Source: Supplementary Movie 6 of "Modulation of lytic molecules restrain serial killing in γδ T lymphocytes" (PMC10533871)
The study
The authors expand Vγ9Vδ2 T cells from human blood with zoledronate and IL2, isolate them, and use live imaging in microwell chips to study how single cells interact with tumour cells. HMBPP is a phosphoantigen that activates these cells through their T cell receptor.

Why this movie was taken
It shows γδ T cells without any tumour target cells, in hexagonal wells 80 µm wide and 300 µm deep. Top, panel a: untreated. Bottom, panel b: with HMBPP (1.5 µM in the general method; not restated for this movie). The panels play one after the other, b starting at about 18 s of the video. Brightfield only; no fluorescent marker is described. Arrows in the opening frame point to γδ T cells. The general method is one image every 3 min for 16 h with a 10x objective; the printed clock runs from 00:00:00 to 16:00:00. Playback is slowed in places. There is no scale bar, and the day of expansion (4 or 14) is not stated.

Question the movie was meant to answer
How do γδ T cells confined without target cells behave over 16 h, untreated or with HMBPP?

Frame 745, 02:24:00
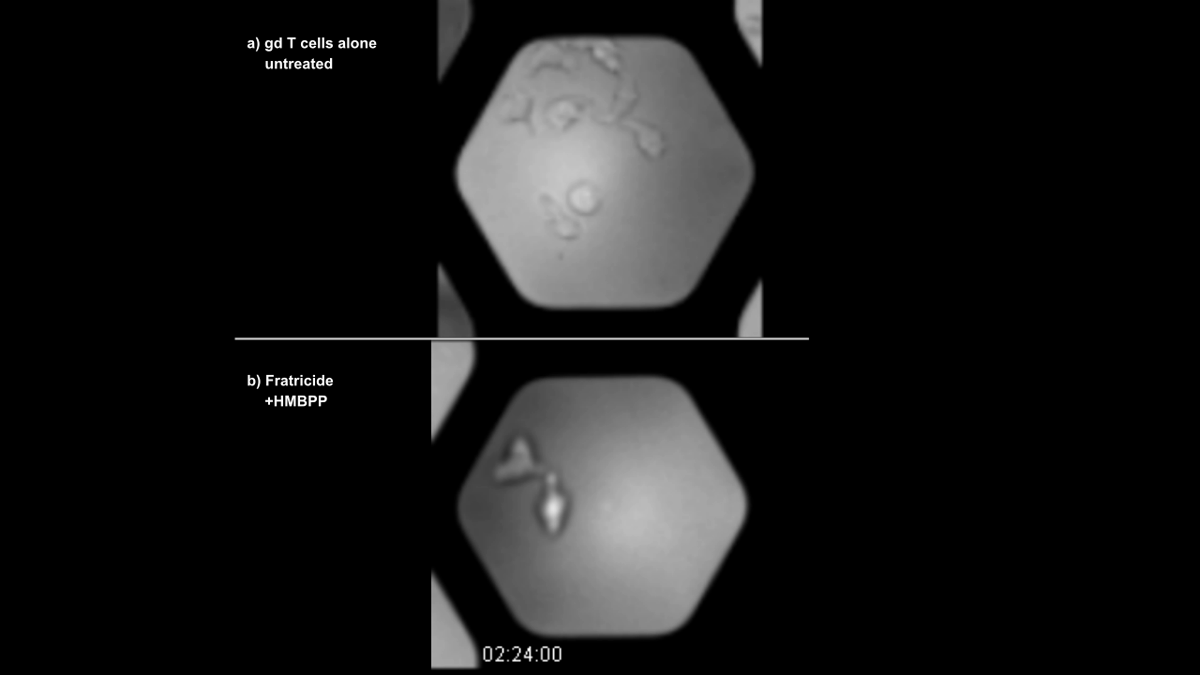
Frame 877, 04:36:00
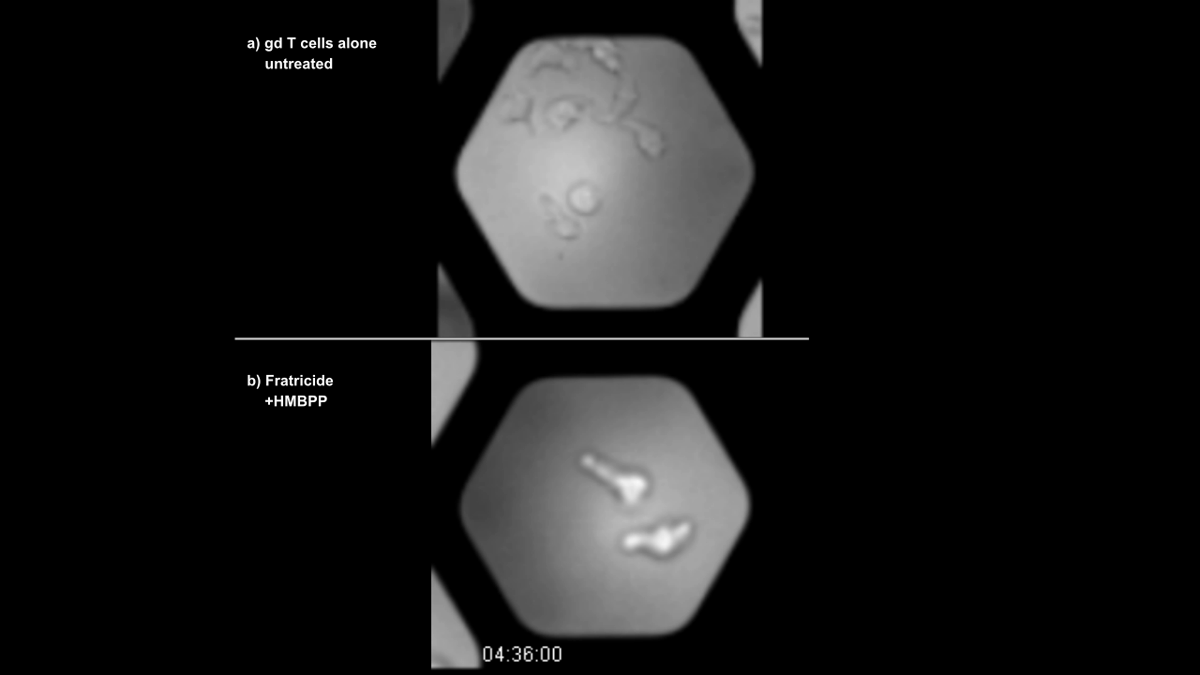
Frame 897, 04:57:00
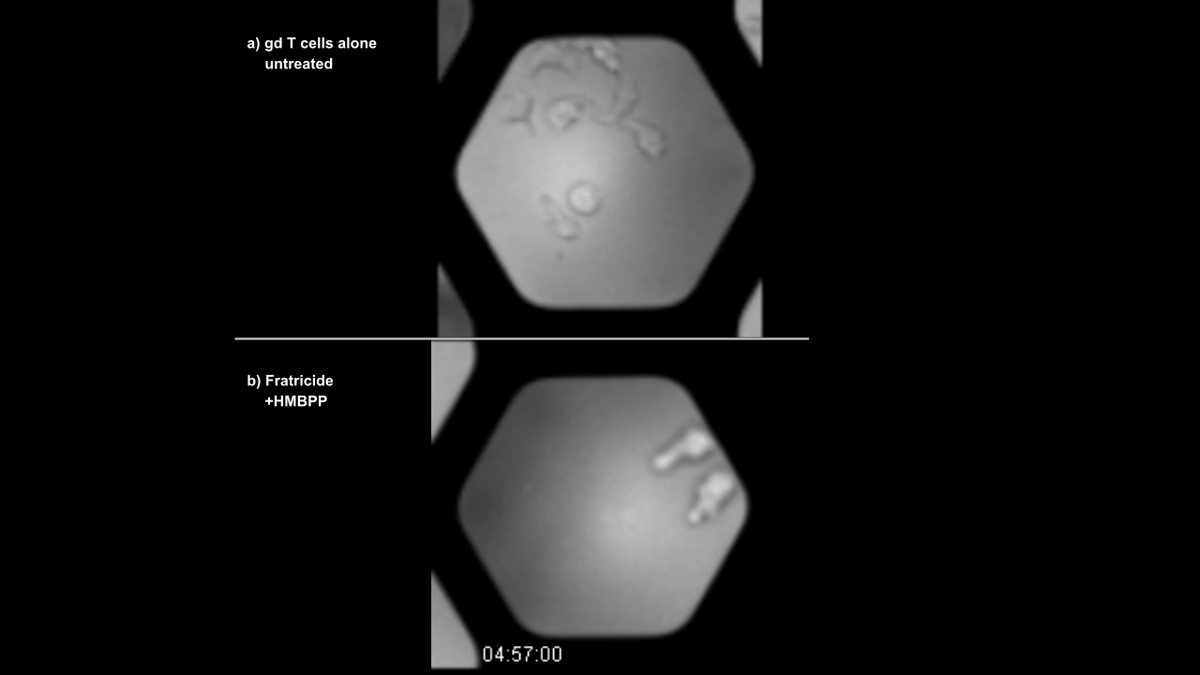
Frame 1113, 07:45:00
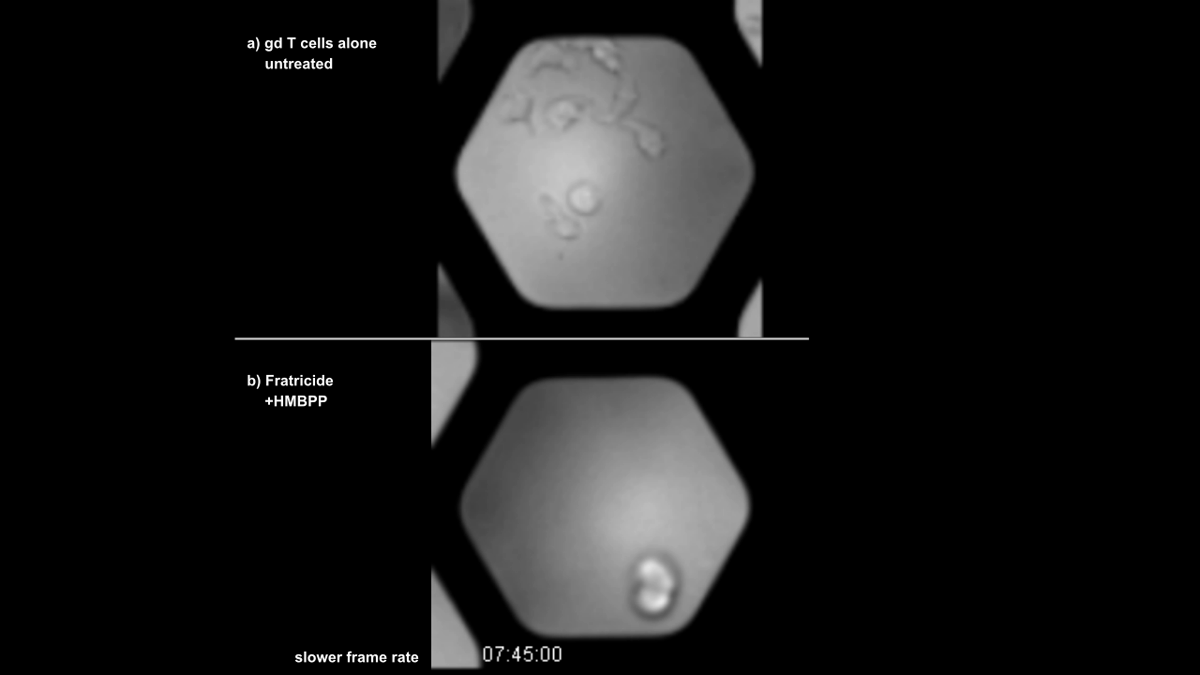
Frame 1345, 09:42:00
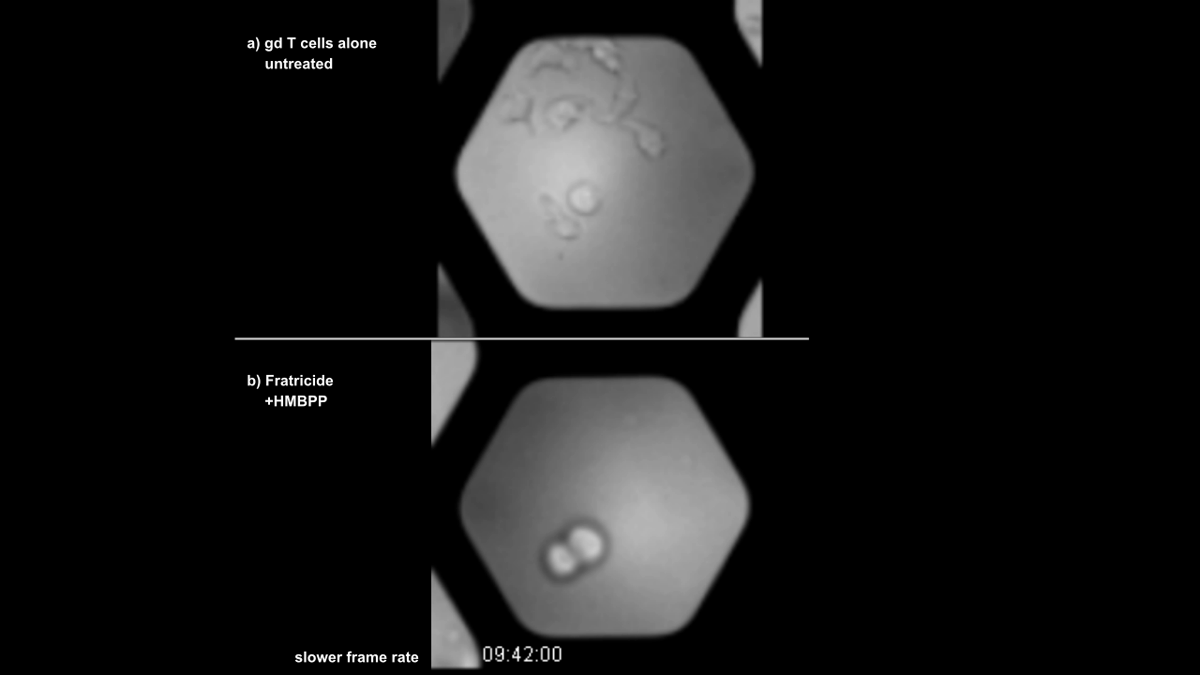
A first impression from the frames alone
The putative killer and victim are probably newborn sisters of one γδ T cell. Seen: one evident cell is pinched into two similar bodies by 0:42. Those two can be followed through crawling, tail contact and a compact conjugate until one blebs at 10:48 and condenses. Known: daughters normally inherit the same rearranged receptor, and phosphoantigen recognition uses butyrophilins that γδ T cells also carry. Inference: HMBPP may let clonal sisters recognise each other, so killing would need no difference in lineage or receptor. Brightfield does not show lytic delivery, so death could also be activation-induced or spontaneous.

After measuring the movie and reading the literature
A dying immune cell and its newborn sister
In the one HMBPP-treated well shown, a single human γδ T cell divides and its two daughters crawl, then lock together for about 3 h 40 min before one of them dies, so this filmed "fratricide" involves sister cells, although the film cannot show that one sister killed the other.

The tests that would show killing are missing and cannot be run here: lone HMBPP-treated cells, unrelated pairs, a death reporter, and blockade of perforin, Fas ligand or BTN3A1. Everything below rests on one pair in one well.

What is seen. In the HMBPP well one round cell sits for about 36 minutes, elongates and is pinched in two by 0:42. Its projected area is about 1,030 pixels; the products measure 553 and 497. Two cells hidden one above the other would have looked only about 500 pixels large, so division is by far the best reading, although spherical volumes would account for only about 73% of the founder. The daughters crawl, often touching at their tails. Two objects are segmented in 72 of 86 frames, the rest being noisy, and no third cell appears in the frames viewed. At about 6:54 both round up and lock together; speed falls by about half. One shows mottling and a bleb at 10:36-10:39, fragments around 11:00 and is a small condensed remnant by 11:24.

So 1 of 1 pair are sisters, almost certainly. That one killed the other is untested. The authors print "Fratricide", and HMBPP does increase killing of, and contact with, tumour cells. Against it, the two cells look symmetric, and tight contact lasts about 3 h 40 min before blebbing: slow beside most granzyme B kills, nearer death-receptor kills, with long tails in both. The survivor stays round for over four hours after the death, enlarges, then abruptly deforms at 15:36-15:42 with no live partner. If that is death, activation-induced death of both sisters becomes attractive; if crawling or division, it does not. The film stops too soon.

Comparisons do not add support. In Movie 2C neither of two daughters dies within nearly four hours, and an untracked doublet in Movie 2B shows no blebbing; HMBPP is not labelled in either. The untreated panel grows from three to about eight or nine cells without death in coarsely sampled frames, but is an unmatched single well.

The paper reports fratricide in wells "with several effector cells" and cites this movie. The sister relation was not found in the passages or supplements searched, nor in the figures viewed. Fratricide among T cells sharing one specificity is known in CD8 cells. What remains new is modest: the filmed lineage of one fratricide-labelled pair.

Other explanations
For the death: activation-induced or cell-autonomous death after HMBPP, contact incidental, about 35%. For: both cells round up together; the survivor stays arrested and deforms at 15:42 with no live partner. Against: it outlasts the other by about 5 h and its end state is ambiguous. 
Spontaneous, handling or phototoxic death, about 15%. For: one event only. Against: no death noticed untreated, but that is another well, coarsely sampled. 
Other causes, about 5%. 
For the lineage, separately: hidden second founder, about 5%; disfavoured by the 2:1 area ratio and cleavage sequence. 
Video artefact: rejected; duplicates are playback repeats.

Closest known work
PMC10533871 (opened): the same event, reported as HMBPP-associated fratricide; sister relation not stated. Nearest other paper opened: PMC4324967: human CD8 T cells carrying acquired tumour antigen activate T cells of the same TCR specificity and become targets of fratricide; differs in αβ cells, peptide-MHC, trogocytosis and no filmed lineage. What is left as new: only the filmed lineage, i.e. that the pair in this one fratricide-labelled event are sisters. Abstract only: PMC5302936, fratricide among TCR-transgenic CD8 cells; PMC7904868, antibody-induced NK fratricide. Opened at search words: PMC7348870 and PMC4295553, phosphoantigen reviews; passages returned did not describe sister killing. From memory, unchecked: self-activation of Vγ9Vδ2 cells by phosphoantigen through their own butyrophilins; a check did not retrieve it.

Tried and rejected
Hidden axial doublet at the start: disfavoured on area. Third cell entering: none seen. Spliced frames: only playback repeats. The survivor's late change as definite death or definite division: neither accepted. Other movies as replication: no equivalent condition. Earlier statement that movement fell by nearly two-thirds: corrected to about half, because kept frames are not equally spaced. Raw segmentation also picks up rim and background objects, so counts were filtered by brightness and solidity; they remain noisy.

